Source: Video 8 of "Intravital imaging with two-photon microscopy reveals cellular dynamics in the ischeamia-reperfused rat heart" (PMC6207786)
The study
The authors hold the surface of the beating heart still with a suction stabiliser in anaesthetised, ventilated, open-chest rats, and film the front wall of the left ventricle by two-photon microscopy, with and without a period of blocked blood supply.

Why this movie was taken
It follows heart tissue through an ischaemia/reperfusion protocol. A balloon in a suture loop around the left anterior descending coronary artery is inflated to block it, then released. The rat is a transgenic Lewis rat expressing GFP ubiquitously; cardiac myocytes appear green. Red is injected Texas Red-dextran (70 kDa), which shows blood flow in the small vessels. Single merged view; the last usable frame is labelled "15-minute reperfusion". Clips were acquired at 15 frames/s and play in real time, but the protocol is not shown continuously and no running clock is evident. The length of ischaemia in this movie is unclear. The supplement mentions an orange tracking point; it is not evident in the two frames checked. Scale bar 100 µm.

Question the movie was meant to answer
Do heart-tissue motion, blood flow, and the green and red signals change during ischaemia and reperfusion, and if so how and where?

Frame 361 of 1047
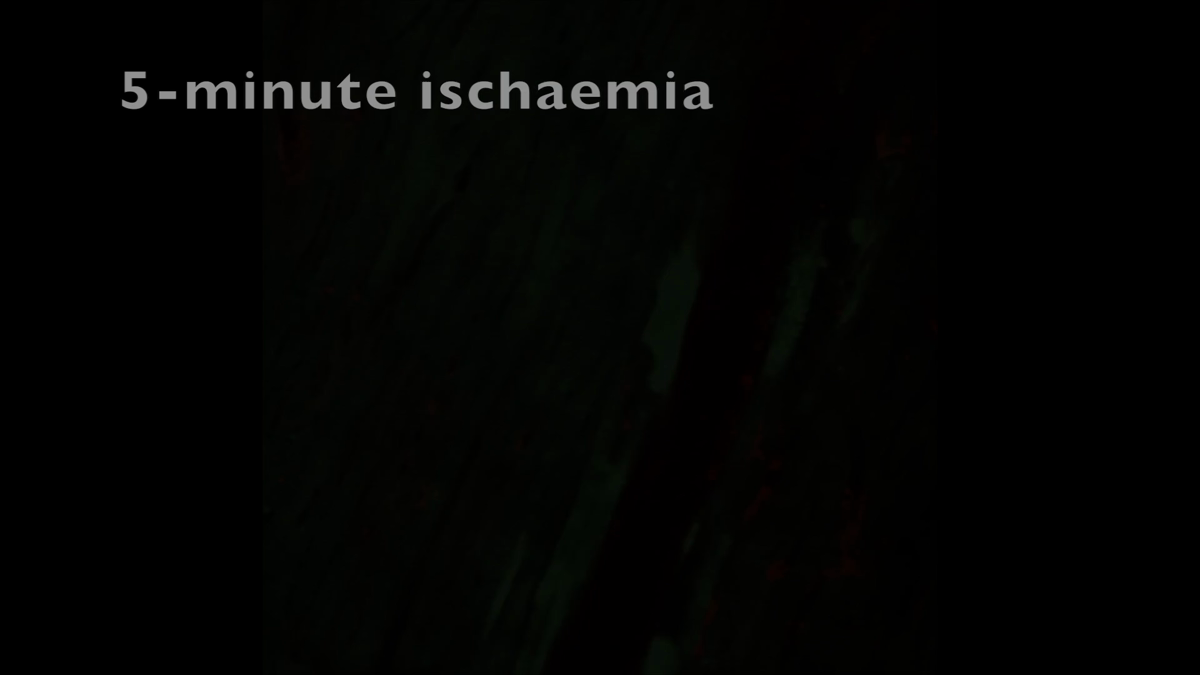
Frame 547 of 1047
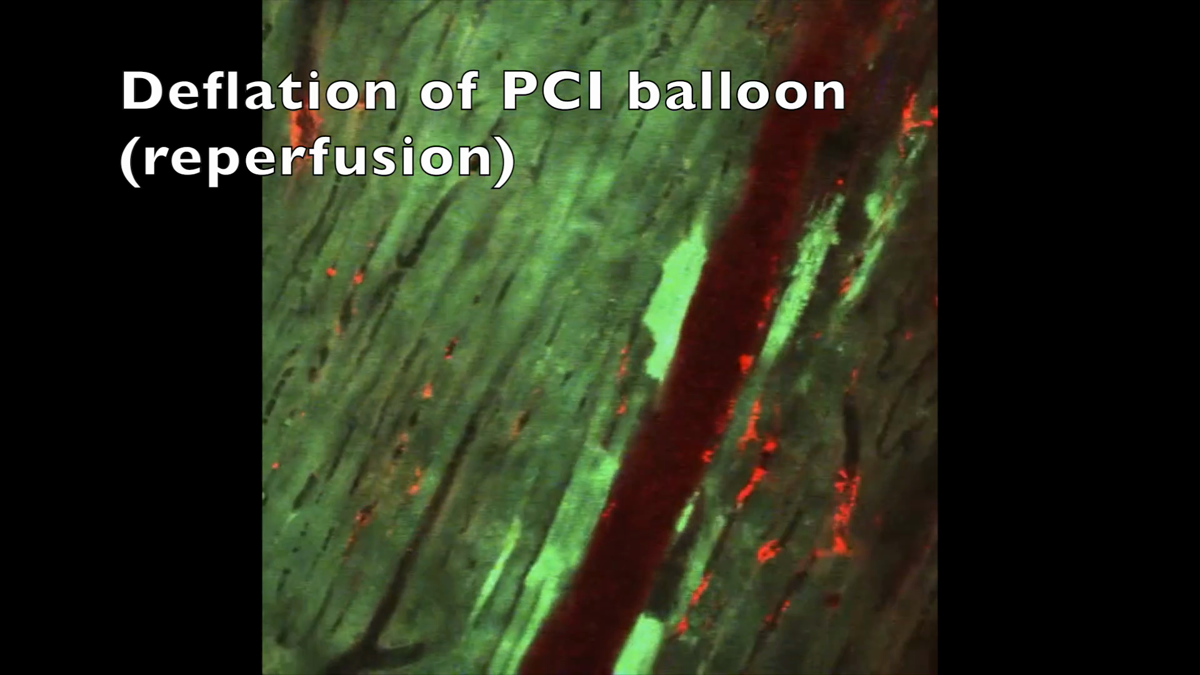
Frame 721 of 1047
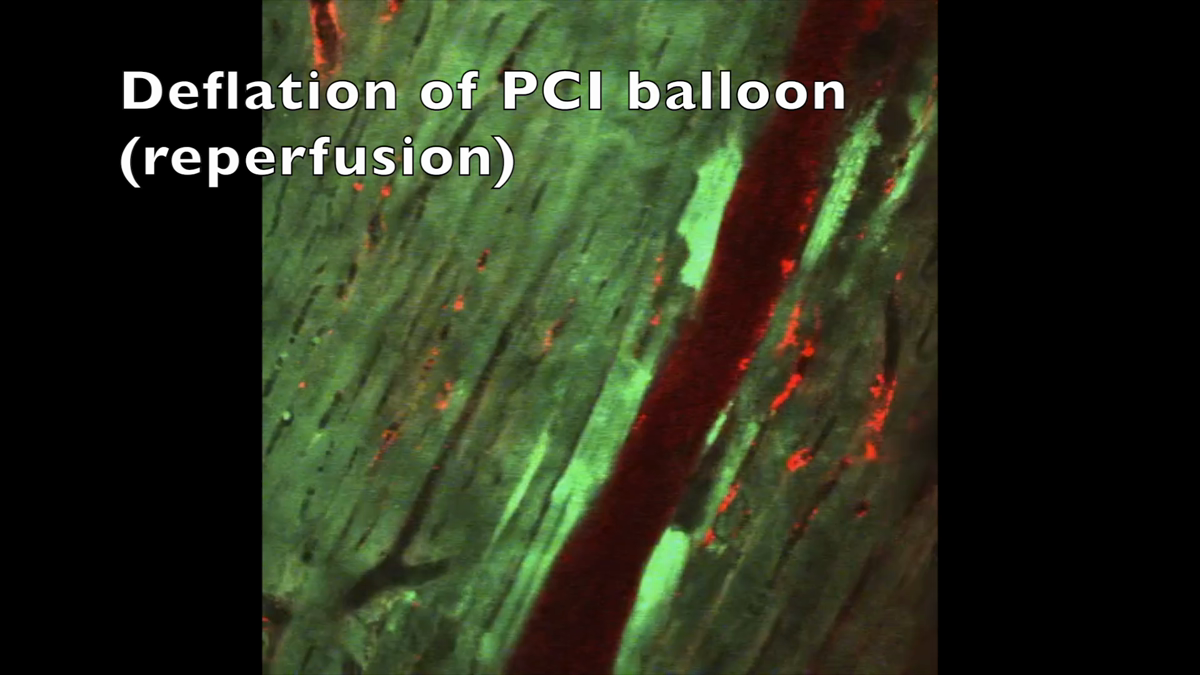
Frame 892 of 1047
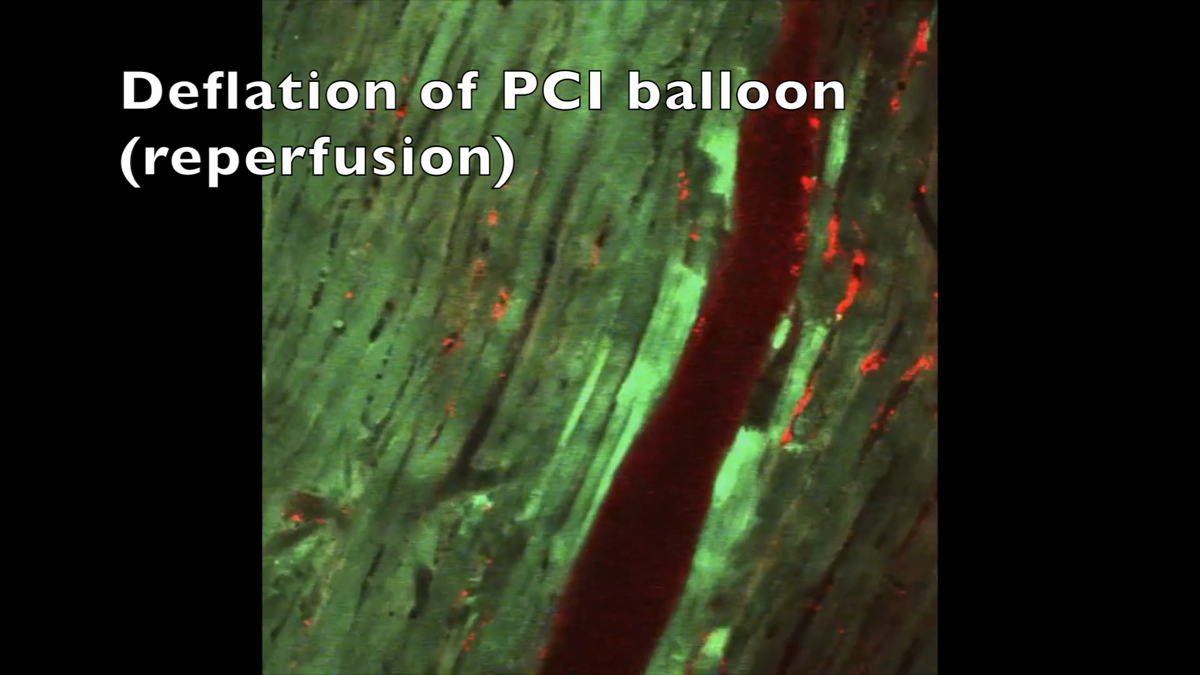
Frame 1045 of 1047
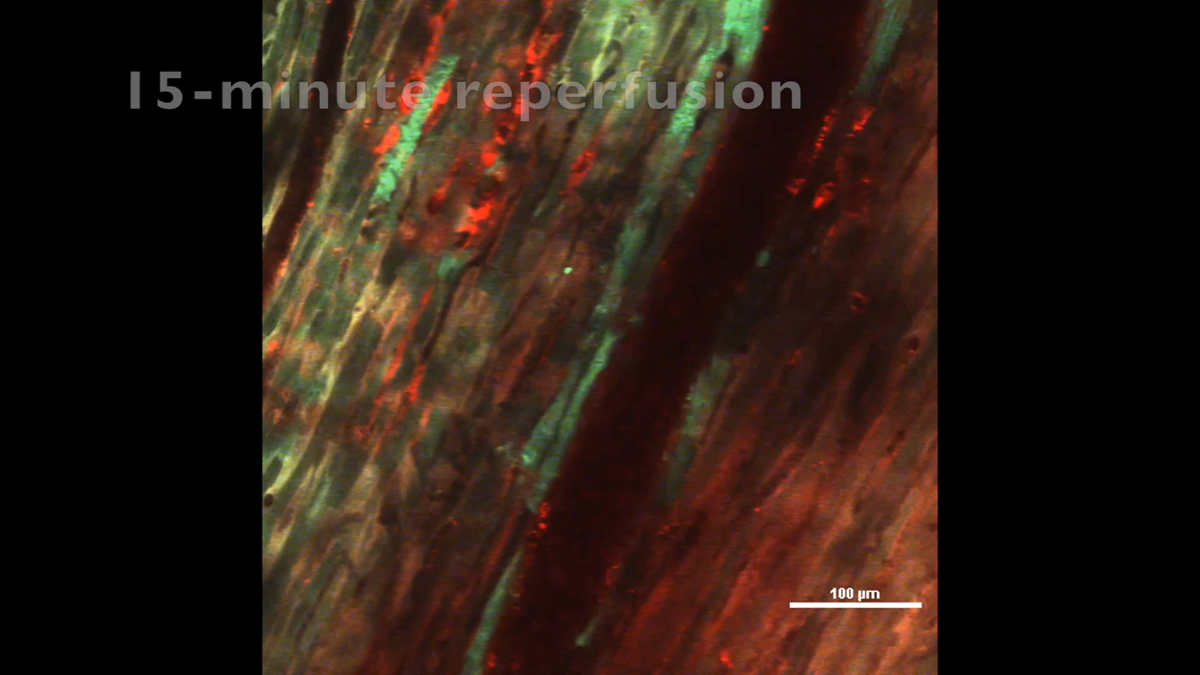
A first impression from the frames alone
Late red signal forms fibre-wide streaks, as if inside myocytes rather than only between them. In the final clip the red signal forms broad bands aligned with the fibres, with narrower dark lines between some of them. Dextran confined to the interstitium should instead outline dark myocytes with thin bright lines. The bands therefore suggest, without proving, that 70 kDa dextran entered permeabilised myocytes, or that dying myocytes became autofluorescent. Either reading is more specific than 'leak'. Blur in depth could also merge interstitial lines into bands.

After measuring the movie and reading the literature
Red dye reported entering heart cells after reperfusion
Fifteen minutes after blood flow returns, the heart tissue turns red in streaks along the muscle fibres; the paper already says the injected dye entered the muscle cells, but this low-magnification clip cannot show whether the red is inside the cells or between them.

If blood-borne dextran stays outside muscle cells, it should draw thin bright lines around dark myocytes. If the cell membrane fails, whole cells should light up. The first reader saw the second pattern in the last clip. The decisive tests, a cell-boundary marker, thin raw-channel sections and an undyed injured heart, cannot be run on this video.

What is seen, in one clip from one rat, is more red. In the lower right, displayed red rises from 52 at frame 925 to 119-127, while green rises from 47 to 62-68, back to its baseline range. Vessel-like pixels grow dimmer, which argues against a simple gain rise, but that mask grew about threefold and includes dark tissue. Colour ratios also shift, so settings or depth may have changed.

'Fibre-wide' is not supported as a new feature. Only 10 of 64, 14 of 73 and 15 of 73 sampled bands exceed 10 um in three late frames, and the fraction was already 19% at frame 925. The width measure also scores Video 11, where cells are visibly filled, the same. A shape measure separates the visible cases: filled cells (Video 11) give skew 0.12 and thickness ratio 1.06, interstitial strips (Video 10) 1.21 and 0.65. The lower right of Video 8 lies between, 0.46-0.62 and about 0.77. But on raw red it matches Video 10, and its thickness ratio was already about 0.70 before. In the upper left, pale strips outline darker cells.

I infer that the red is mostly between cells (about 78%), perhaps with some filled myocytes (about 42%). Leak blurred into bands is nearly as likely (36%). Bleed-through alone does not fit red rising 2.3-fold against green 1.4-fold; autofluorescence is not excluded, since the only undyed control is a normal heart.

The source paper already makes the claim: dextran 'penetrated cardiac myocytes after I/R (15 min)', with a permeability index that rises after short and, more, after prolonged I/R. Its own panels show strips between cells after the short protocol and cell-wide red after the prolonged one. The index scales red to green, so GFP loss alone can raise it; that is my inference. A later review describes the same images as vascular leak onto the myocytes. Tracer entry into injured heart cells is also known from Evans blue work.

Nothing is left as a new finding. Only the location of the red in this clip remains open.

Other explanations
(1) Interstitial leak only, merged into bands by blur or oblique cut: about 36%. For: mostly narrow bands, raw-red shape equal to Video 10, Video 10 itself mainly interstitial. Against: lower skew than Video 10 after unmixing and the authors' statement.
(2) Red mostly inside permeable myocytes: about 12%. For: the authors' statement and Video 11. Against: no shape measure reaches Video 11.
(3) Autofluorescence of dying myocytes, GFP bleed-through or changed display settings: about 10%. For: no undyed injured heart; undyed normal GFP tissue bleeds into red; blue/green ratio of GFP-dominant pixels shifts from 0.55 to 0.63; the late clip may differ in gain. Against: bleed-through should follow green, but red rises 2.3-fold from frame 925 to 1001 while green rises 1.4-fold, and red persists after approximate unmixing (87-104 versus 35). Autofluorescence is not excluded.

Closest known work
Nearest: PMC6207786 (source, opened): same claim, dextran in myocytes after I/R; it does not measure cell interior versus gap. Left as new: nothing as a finding; only a caution about where the red lies in this clip. PMC9773169 (opened, passages): review of the same images, describing dextran leaking 'onto the myocytes' as a sign of microvascular leak. PMC7445276 (opened, passages): Evans blue uptake in mouse hearts after I/R, read as necrosis; histology at 2 weeks. PMC6803816 (opened, search terms only): intravital injured beating mouse heart; no passage on dextran in myocytes came up. PMC9839396 (seen in search, not opened): vascular leak in reperfused rat heart.

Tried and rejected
Averaging frames at one cardiac phase: no other frame matched frame 1001 above 0.97, so single frames were used. First automatic fibre direction was wrong in several boxes, replaced by a local search. Band width does not separate the visible controls or before from after. Red-green correlation does not separate lower right from upper left, nor late from frame 925. The vessel-dimming measure is weak because its mask grew about threefold. Unmixing coefficients (0.48, 0.26) are approximate, taken from merged video, and were applied to other movies too. A check failed on a code error and was rerun as a check. The first version of this report said green barely changed and gave the mixture 55%; both were corrected.

